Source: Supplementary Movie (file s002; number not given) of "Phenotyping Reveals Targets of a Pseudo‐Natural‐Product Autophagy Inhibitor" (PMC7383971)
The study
The authors make new compounds by fusing the Cinchona alkaloid scaffold with an indole ring, screen them in cell-based assays, and examine how one of them, azaquindole-1, affects cultured human cells.

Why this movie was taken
It belongs to the live imaging of Hek293A cells stably expressing EGFP-WIPI2b, a protein recruited to autophagosome initiation sites in a PI3P-dependent way. Cells were placed in EBSS (starvation medium) with or without azaquindole-1; wortmannin was used as a comparison. Which treatment this file shows is not given by its caption or labels, so it is unsure. The signal is shown in greyscale. Both panels show the same field: left, 'Raw Images'; right, 'Spot Detector', the same images with the output of spot detection. One image every 15 s for 1 h (241 frames); the printed clock runs from 00:00:00 to 01:00:00. A scale bar is drawn, but its length is not stated for the movie (10 µm in the related still figure).

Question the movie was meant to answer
How does the distribution of EGFP-WIPI2b in the cells behave over one hour of treatment, and do any discrete foci appear?

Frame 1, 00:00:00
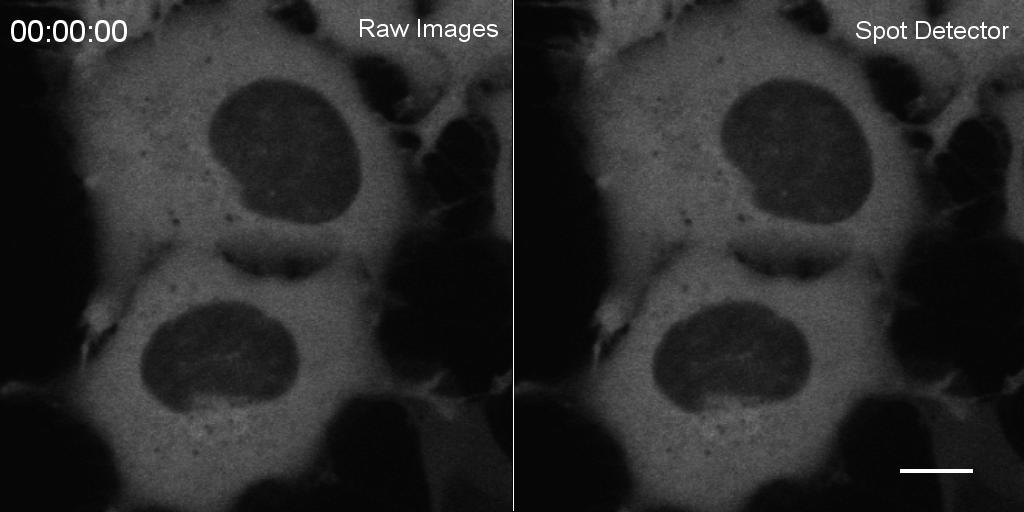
These Hek293A cells carry EGFP-WIPI2b, a reporter for the first steps of autophagosome building. From other work, amino acid starvation, as in EBSS, quiets mTORC1 and frees the ULK1 complex, which activates the lipid kinase VPS34 at ER-associated sites. VPS34 makes PI3P there. WIPI2b binds this lipid and recruits ATG16L1 with ATG5–ATG12, so that LC3 can be attached to the growing membrane. Each active site should therefore appear as a bright WIPI2b punctum lasting minutes, and wortmannin, which blocks PI3P synthesis, should prevent it. The movie asks whether such sites form under this treatment, which is not identified.

At the start, WIPI2b is almost entirely a soluble cytosolic pool. It fills the cytoplasm of the two central cells evenly and is much sparser in their nuclei, apart from faint specks and a streak whose nature is unclear. Small dark cytoplasmic spots are probably vesicles or other organelles that exclude the protein. Beside the indented nucleus of the lower cell, the signal is slightly brighter and mottled, perhaps weak association with clustered membranes, but it resolves into no clear focus, and the spot detector marks nothing. Initiation may not have begun, or PI3P may already be blocked; one frame cannot separate these.

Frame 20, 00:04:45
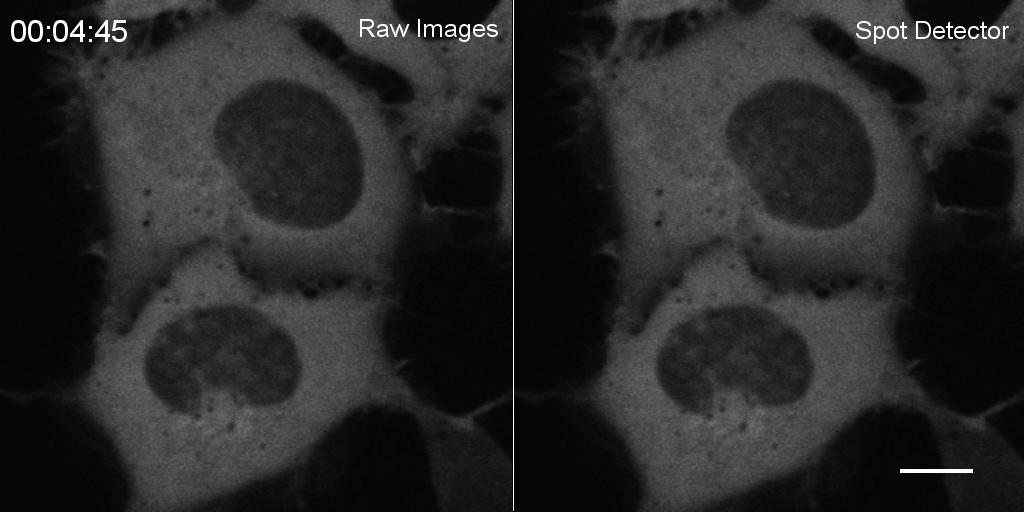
WIPI2b stays dispersed in the cytosol through nearly five minutes: neither central cell gathers it into a persistent bright focus, and the detector marks nothing. The same reporter can be in puncta this early, since the paper's companion movie, whose treatment is also unlabelled, shows marked foci from its first frame. A lag before initiation remains possible if these cells were starved for less time, but a lack of usable PI3P fits as well.

The cells themselves are active. The small WIPI2b-excluding bodies shift and regroup between frames, as expected of vesicles carried along the cytoskeleton, probably endosomes, lysosomes or lipid droplets; none gains a WIPI2b rim. The border between the two cells also remodels: the lower cell pushes a blunt peak against its neighbour, while the upper cell's free side draws inward slightly, leaving thin processes, probably retraction fibres.

The lower nucleus looks more mottled and its cleft deeper, and the earlier streak is no longer distinct. That streak was probably an envelope fold rather than a WIPI2b structure, although a small focus shift could contribute to these changes. The mottled zone beside the cleft persists without condensing into puncta.

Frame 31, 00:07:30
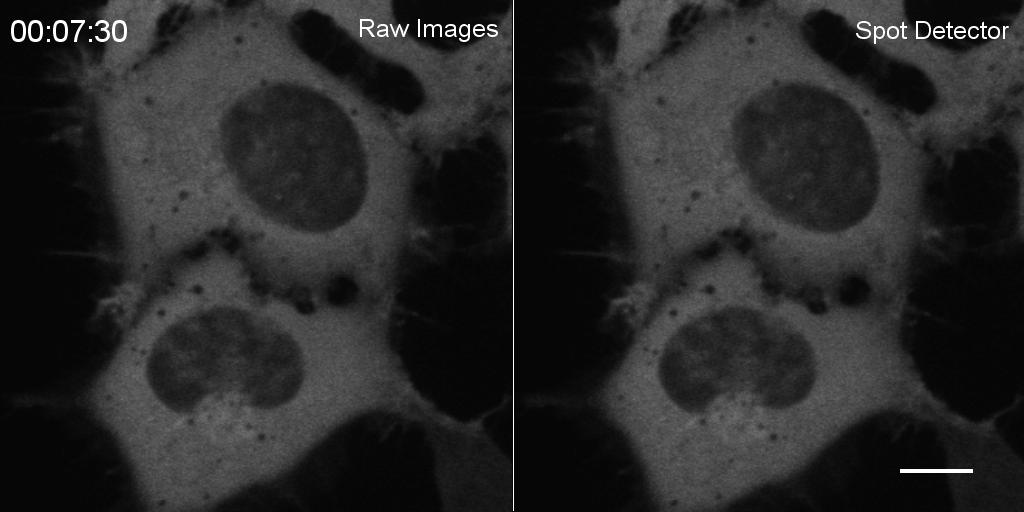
WIPI2b still stays in the soluble cytosolic pool: neither central cell forms a persistent bright focus, and the detector marks nothing at seven and a half minutes. A tiny speck recurs within the upper nucleus, an unlikely place for phagophore initiation; it may be a small envelope fold.

The clearest change is at the border between the two cells, where a rounded, WIPI2b-free compartment enlarges from about 5:15 and is well defined by 7:00. It could be fluid trapped between the cells as their edges separate, or a macropinosome or swollen endosome inside one of them. PI3K inhibition can swell endosomes in other cells, but one such body does not identify the treatment. It gains no WIPI2b rim. The gap between the upper cell and its upper neighbour also widens, and lacy protrusions appear at the left end of the shared border, so cell edges and contacts remain dynamic.

The lower nucleus's cleft alternates between deep and shallow, so its earlier deepening was probably focus variation rather than lasting reshaping.

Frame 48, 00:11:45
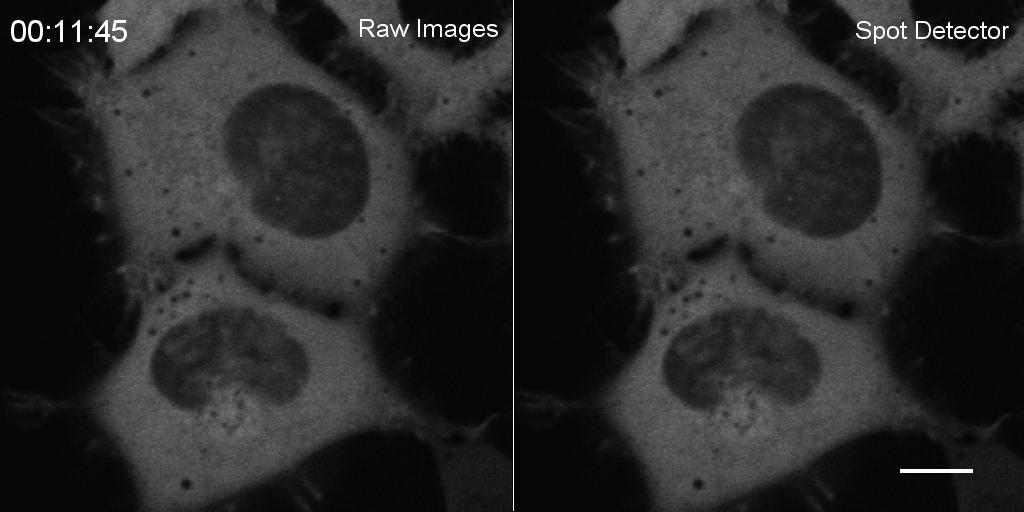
WIPI2b remains a soluble cytosolic pool at nearly twelve minutes. Neither central cell builds a lasting punctum and the detector marks nothing, so the result still fits a slow start or a lack of usable PI3P, with the lag explanation now slightly weaker.

The cells are instead closing their gaps. The rounded WIPI2b-free compartment shrinks from about 9:00 and, by 11:45, is only a small dark end of a narrow cleft between the two cells. This favours trapped fluid squeezed out as their edges press together over a swollen endosome, though a fusing or collapsing macropinosome, or some focus drift, is possible. The gap to the upper neighbour also narrows after widening earlier, probably as thin cell margins spread into it.

In the lower cell, small WIPI2b-excluding bodies gather in the nuclear cleft, most clearly from 10:15. This is probably the pericentriolar region, where microtubules collect endosomes, lysosomes and Golgi. The bodies displace the mottled signal without acquiring distinct WIPI2b rims.

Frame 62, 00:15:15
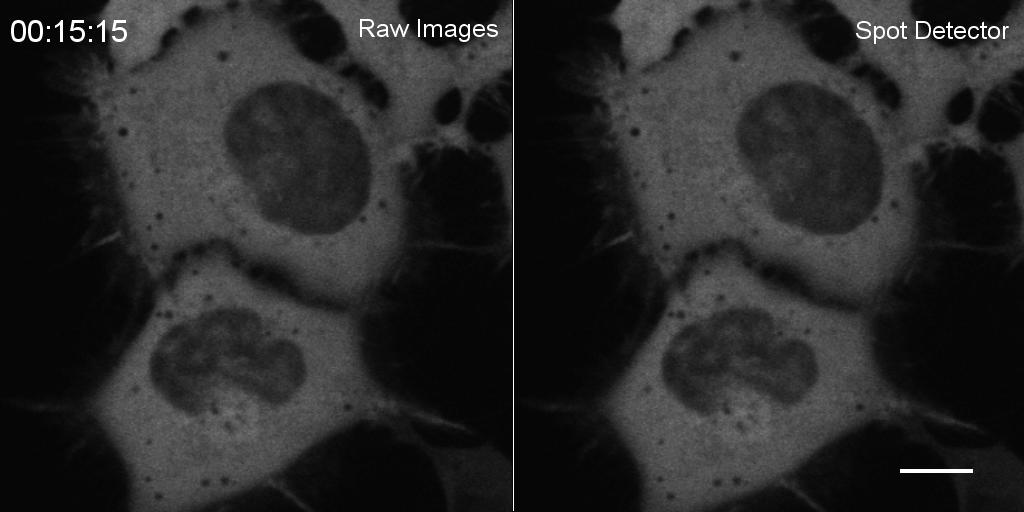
WIPI2b stays in the soluble cytosolic pool past fifteen minutes. Neither central cell forms a lasting punctum and the detector marks nothing, so a simple start-up lag becomes somewhat less likely, though delayed initiation and lack of PI3P remain indistinguishable.

The gap closure I described earlier did not last at the central border: from about 13:00 the separate dark pockets give way to a continuous, widening cleft. The two cells are probably loosening or retracting their margins here, although a focus change could exaggerate the width. Along the upper neighbours, the gaps become scalloped openings separated by thin cytoplasmic bridges, consistent with contacts that hold at some points and part at others.

In the right-hand neighbour, a distinct oval WIPI2b-free opening appears by 13:30, near an earlier small dark spot, then enlarges and elongates. Its resemblance to the adjacent openings suggests a gap in or between thin cell margins, but a swelling vacuole is possible. It gains no WIPI2b rim. The excluding bodies in the lower nuclear cleft also remain without foci.

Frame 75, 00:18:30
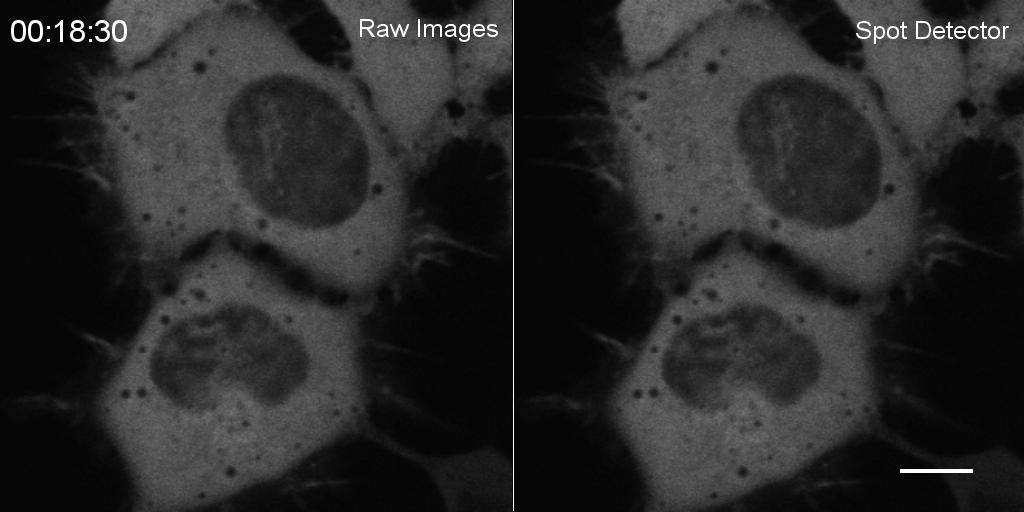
WIPI2b remains a soluble cytosolic pool past eighteen minutes. Neither central cell forms a lasting cytoplasmic punctum and the detector marks nothing, so a short start-up lag is again a little less likely, but the treatment remains unidentified.

The WIPI2b-excluding bodies begin to swell in both central cells. Their largest members grow from about 1.2 to 1.5 µm across (if the bar is 10 µm), and bodies wider than 1.2 µm rise from about two to six, so these are probably enlarging endosomes or lysosomes. In other work, VPS34 inhibition swells endosomes within an hour (PMC8946653), but other treatments could do so too.

The neighbours now spread back over the upper gaps. A rounded lobe of cytoplasm becomes distinct against the upper cell from about 17:00, while the oval opening in the right-hand neighbour shrinks from about 16:15 to a small dark hole, which favours a gap in thin, moving margins over the swelling vacuole I considered earlier. At the central border, the continuous cleft breaks by 17:30 into pockets separated by thin bridges, probably adhesions or interdigitating protrusions. A faint streak recurs along much the same line in the upper nucleus, fitting an envelope fold passing through focus.

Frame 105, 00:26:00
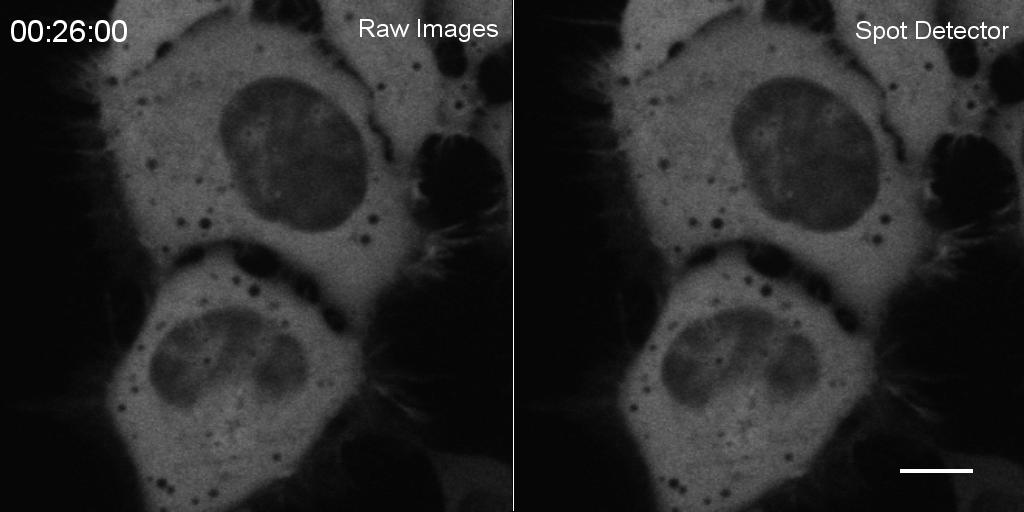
WIPI2b still fails to assemble at initiation sites: at twenty-six minutes it remains soluble in both central cells, without a lasting cytoplasmic punctum or a detector mark. In other work, starved cells often show puncta by this time, so I now lean toward suppressed PI3P production or a block upstream of it, though slow initiation in the two cells is not excluded.

The WIPI2b-excluding bodies keep enlarging in both central cells through this whole interval: the largest go from about 1.5 to 1.8 µm across (if the bar is 10 µm), and small ones become more numerous. Growth that continues while the focus wanders both ways is hard to explain by a focus shift alone, so endosomes or lysosomes are probably swelling, as happens when VPS34 is inhibited in other cells (PMC8946653). None gains a clear WIPI2b rim.

The right-hand neighbour extends cytoplasm down along the upper cell, and by 26:00 thin margins almost enclose the cell-free space beside them, with fine protrusions at its edge. The central cleft becomes more continuous, then divides again into bridged pockets, supporting reversible contacts rather than lasting separation.

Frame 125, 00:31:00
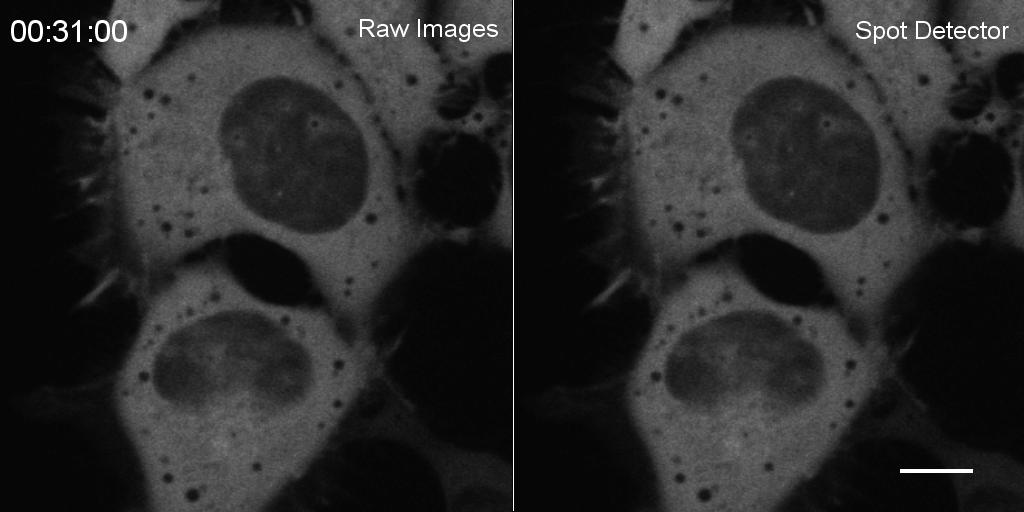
WIPI2b remains a soluble cytosolic pool at thirty-one minutes: neither central cell forms a lasting cytoplasmic punctum and the detector marks nothing. This strengthens the case for little usable PI3P or a block upstream, without identifying the treatment. The swollen WIPI2b-excluding bodies hold their size in these five minutes: their growth pauses, but they stay clearly wider and more numerous than at the start, so the swelling stands.

The upper nucleus shows two small dark bodies, each with a brighter surround; one was already discernible before this interval and the other becomes clear from 26:45. Each is probably a vesicle in a cytoplasm-filled envelope invagination seen in cross-section; the halo is then cytosolic WIPI2b, not recruitment to its membrane.

The two central cells pull apart locally. One pocket of the cleft grows into a large lens while the smaller pockets beside it fade or merge. Both cells draw in their left margins, and the upper one leaves more spiky processes, probably retraction fibres. On the opposite side, a thin cytoplasmic strand closes off the rounded cell-free space by 27:45 and largely persists.

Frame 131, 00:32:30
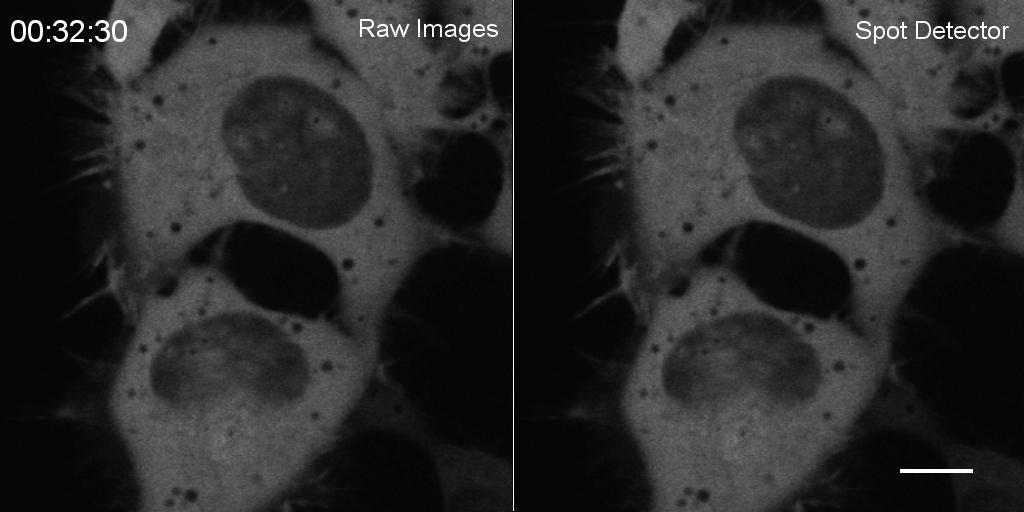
WIPI2b remains a soluble cytosolic pool in both central cells, with no lasting cytoplasmic punctum and no detector mark at thirty-two and a half minutes. The extra ninety seconds barely change the balance between suppressed PI3P and another block upstream.

The two cells go on separating locally. The large lens between them widens and rounds at its right end, mostly by 32:00, while their margins stay joined beyond it, so the opening is a pocket held between contacts and not a full split. A thin strand sharpens across its left end from about 31:45 and persists, probably a membrane tether or retraction fibre left as the margins part. A finer strand at the opposite end is brief.

The upper cell's border with its right-hand neighbour becomes less distinct, suggesting overlapping margins, and fewer excluding bodies are visible in the upper cell; a slight focus change could explain both. The brighter surround of the body in its nucleus broadens, still consistent with a cytoplasm-filled invagination.

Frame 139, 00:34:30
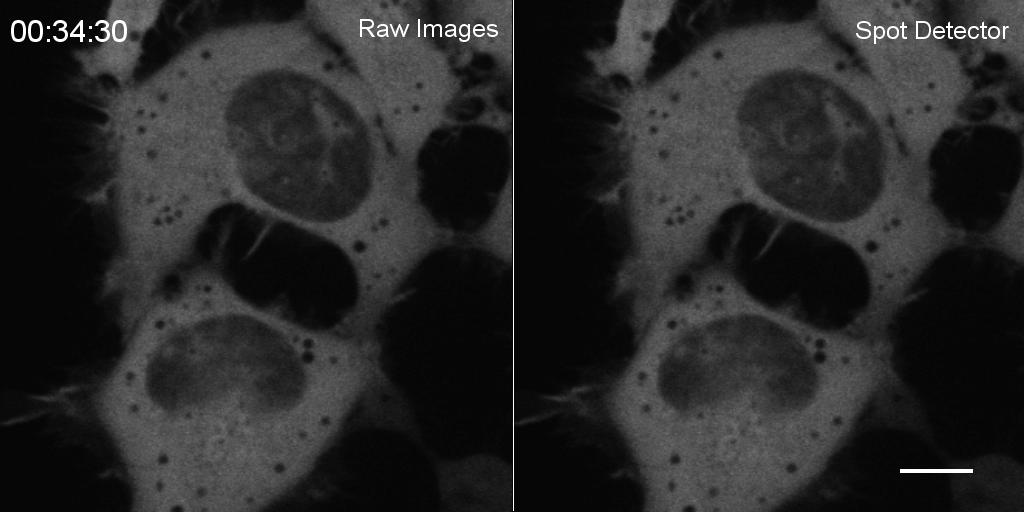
WIPI2b stays soluble in both central cells at thirty-four and a half minutes, with no lasting cytoplasmic punctum and no detector mark, so poor PI3P supply or an upstream block remains the better guess.

The upper nucleus gains a branching network of WIPI2b-containing lines from about 33:15, extending from the surround of its small dark body. The lines are probably cytoplasm-filled folds of the nuclear envelope, which fits the invagination reading better than autophagic membranes. The envelope may be wrinkling, or the focal plane may have moved nearer the nuclear surface. More excluding bodies also appear in the upper cell and its border slit with the right-hand neighbour returns, so focus probably explained their earlier loss, rather than overlapping margins.

The pocket between the central cells lengthens and deepens at its left end. A small projection rises from the lower cell by 33:15, and a thin process from the upper margin sharpens by 34:30, either a new filopodium or a retraction fibre.

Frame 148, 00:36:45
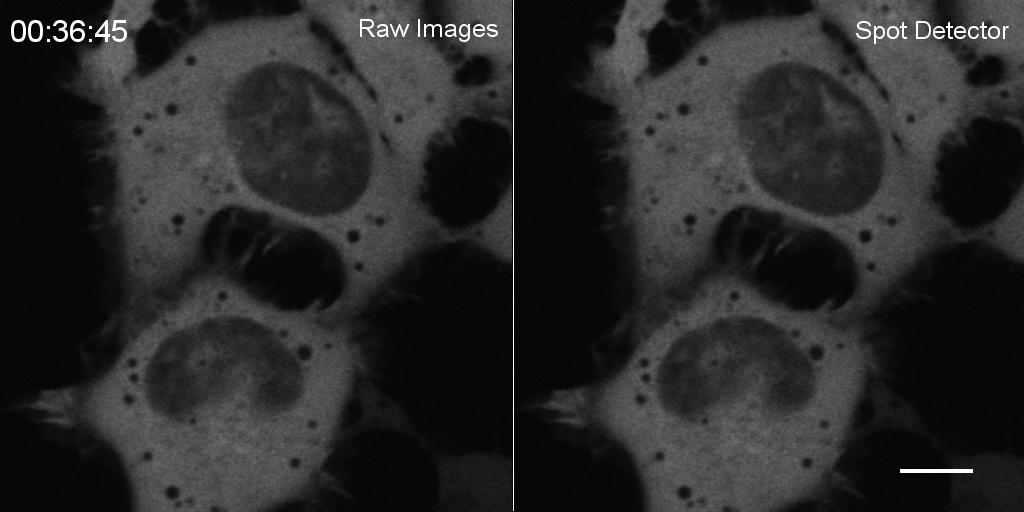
WIPI2b still stays soluble in both central cells at nearly thirty-seven minutes. A faint mottled brightening beside the upper nucleus in the last frames is diffuse, and the detector marks nothing, so the balance of explanations is unchanged.

The WIPI2b-excluding bodies coalesce. Beside the lower nucleus, two that touch at 34:30 are one by 34:45; a smaller body then comes alongside, and by 35:30 a single large body is left, which persists. They probably fused in steps, as endosomes or lysosomes can, which is one way for the swollen bodies to grow, though one may have slipped behind the other. The product gains no WIPI2b rim.

The pocket between the central cells has stopped growing and shrinks from its right end, mainly after 36:00. The lower cell sends fine spikes into it from about 35:15, and the small gap on its left fills, so the margins are probably re-engaging. The lower cell also draws in its right side, leaving spiky fibres, while its opposite tip broadens into a ragged fan.

The upper nucleus's network softens into a diffuse wedge, favouring a focus change over lasting wrinkling.

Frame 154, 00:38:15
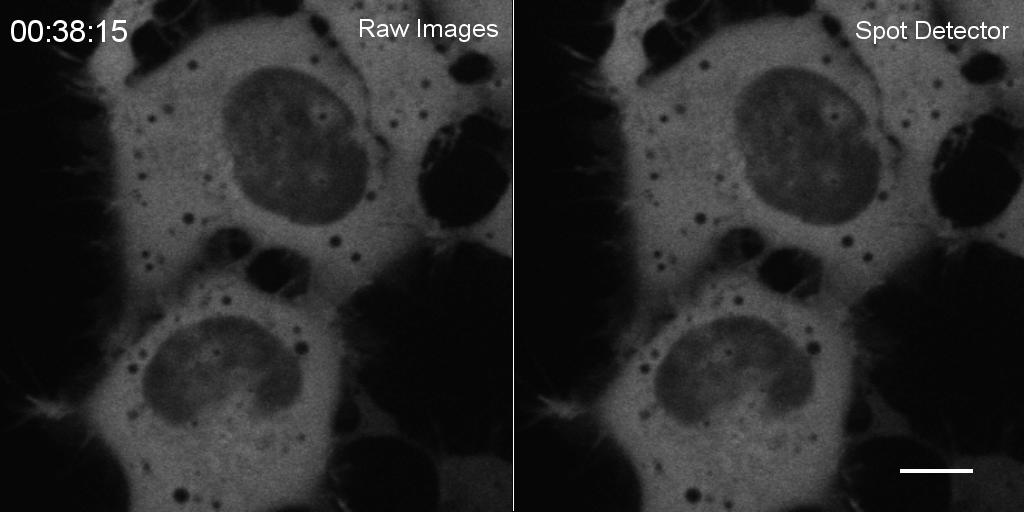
The two central cells close the pocket between them, with the fastest change from about 37:00 to 37:30. Both ends draw in as cytoplasm advances, and a strand across the middle thickens into a bridge that splits the opening into two smaller pockets by 38:00. A second, finer strand crosses the right pocket from 37:30. The margins are probably zipping together along protrusions that meet and broaden, which strengthens the re-engagement reading, although focus drift may exaggerate the speed.

WIPI2b remains soluble throughout: the faint patch beside the upper nucleus does not condense, and the detector marks nothing, so low PI3P or an upstream block stays favoured.

In the upper nucleus, the wedge shrinks to a halo around one small dark body, with a second, similar ringed body below it. This fits cytoplasm-filled envelope invaginations cut at a new level. More excluding bodies appear in the upper cell and right-hand neighbour, probably for the same focal reason, and none acquires a WIPI2b rim.

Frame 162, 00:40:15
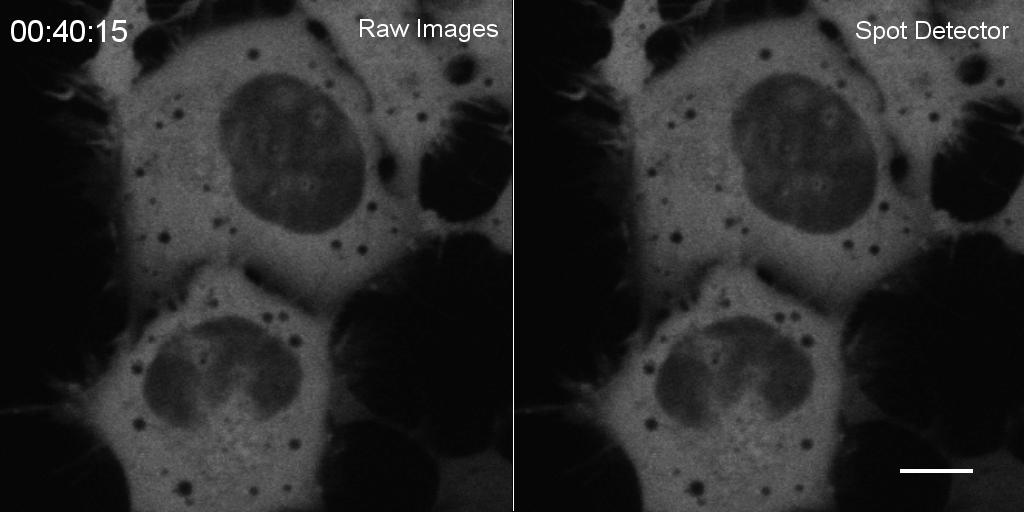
The two central cells nearly finish closing the pocket between them. The left part collapses into a narrow seam by 39:00, while the right part shrinks more gradually into a thin oblique cleft by 40:15. The bridge between them becomes the contact at the lower cell's rising peak, supporting re-engagement spreading from that point. Actin-driven protrusion probably pushes the margins together and squeezes out fluid. Closure is not general, though: from 39:00 a small oval gap opens and persists in the slit between the upper cell and its right-hand neighbour.

Two WIPI2b-excluding bodies near the upper cell's free side sit side by side at 40:00 and are one by 40:15. Each was about 1.3 µm across (if the bar is 10 µm) and the product is about 1.6 µm, the size expected if their volumes add, so they very probably fused.

In the lower nucleus, a brighter surround forms around a small dark body from about 39:00 and broadens into a band nearly cutting off the left lobe by 40:15. This is probably a cytoplasm-filled envelope groove, either deepening or newly in focus.

WIPI2b itself stays soluble at forty minutes, without lasting cytoplasmic puncta or detector marks, so low PI3P or an upstream block remains favoured.

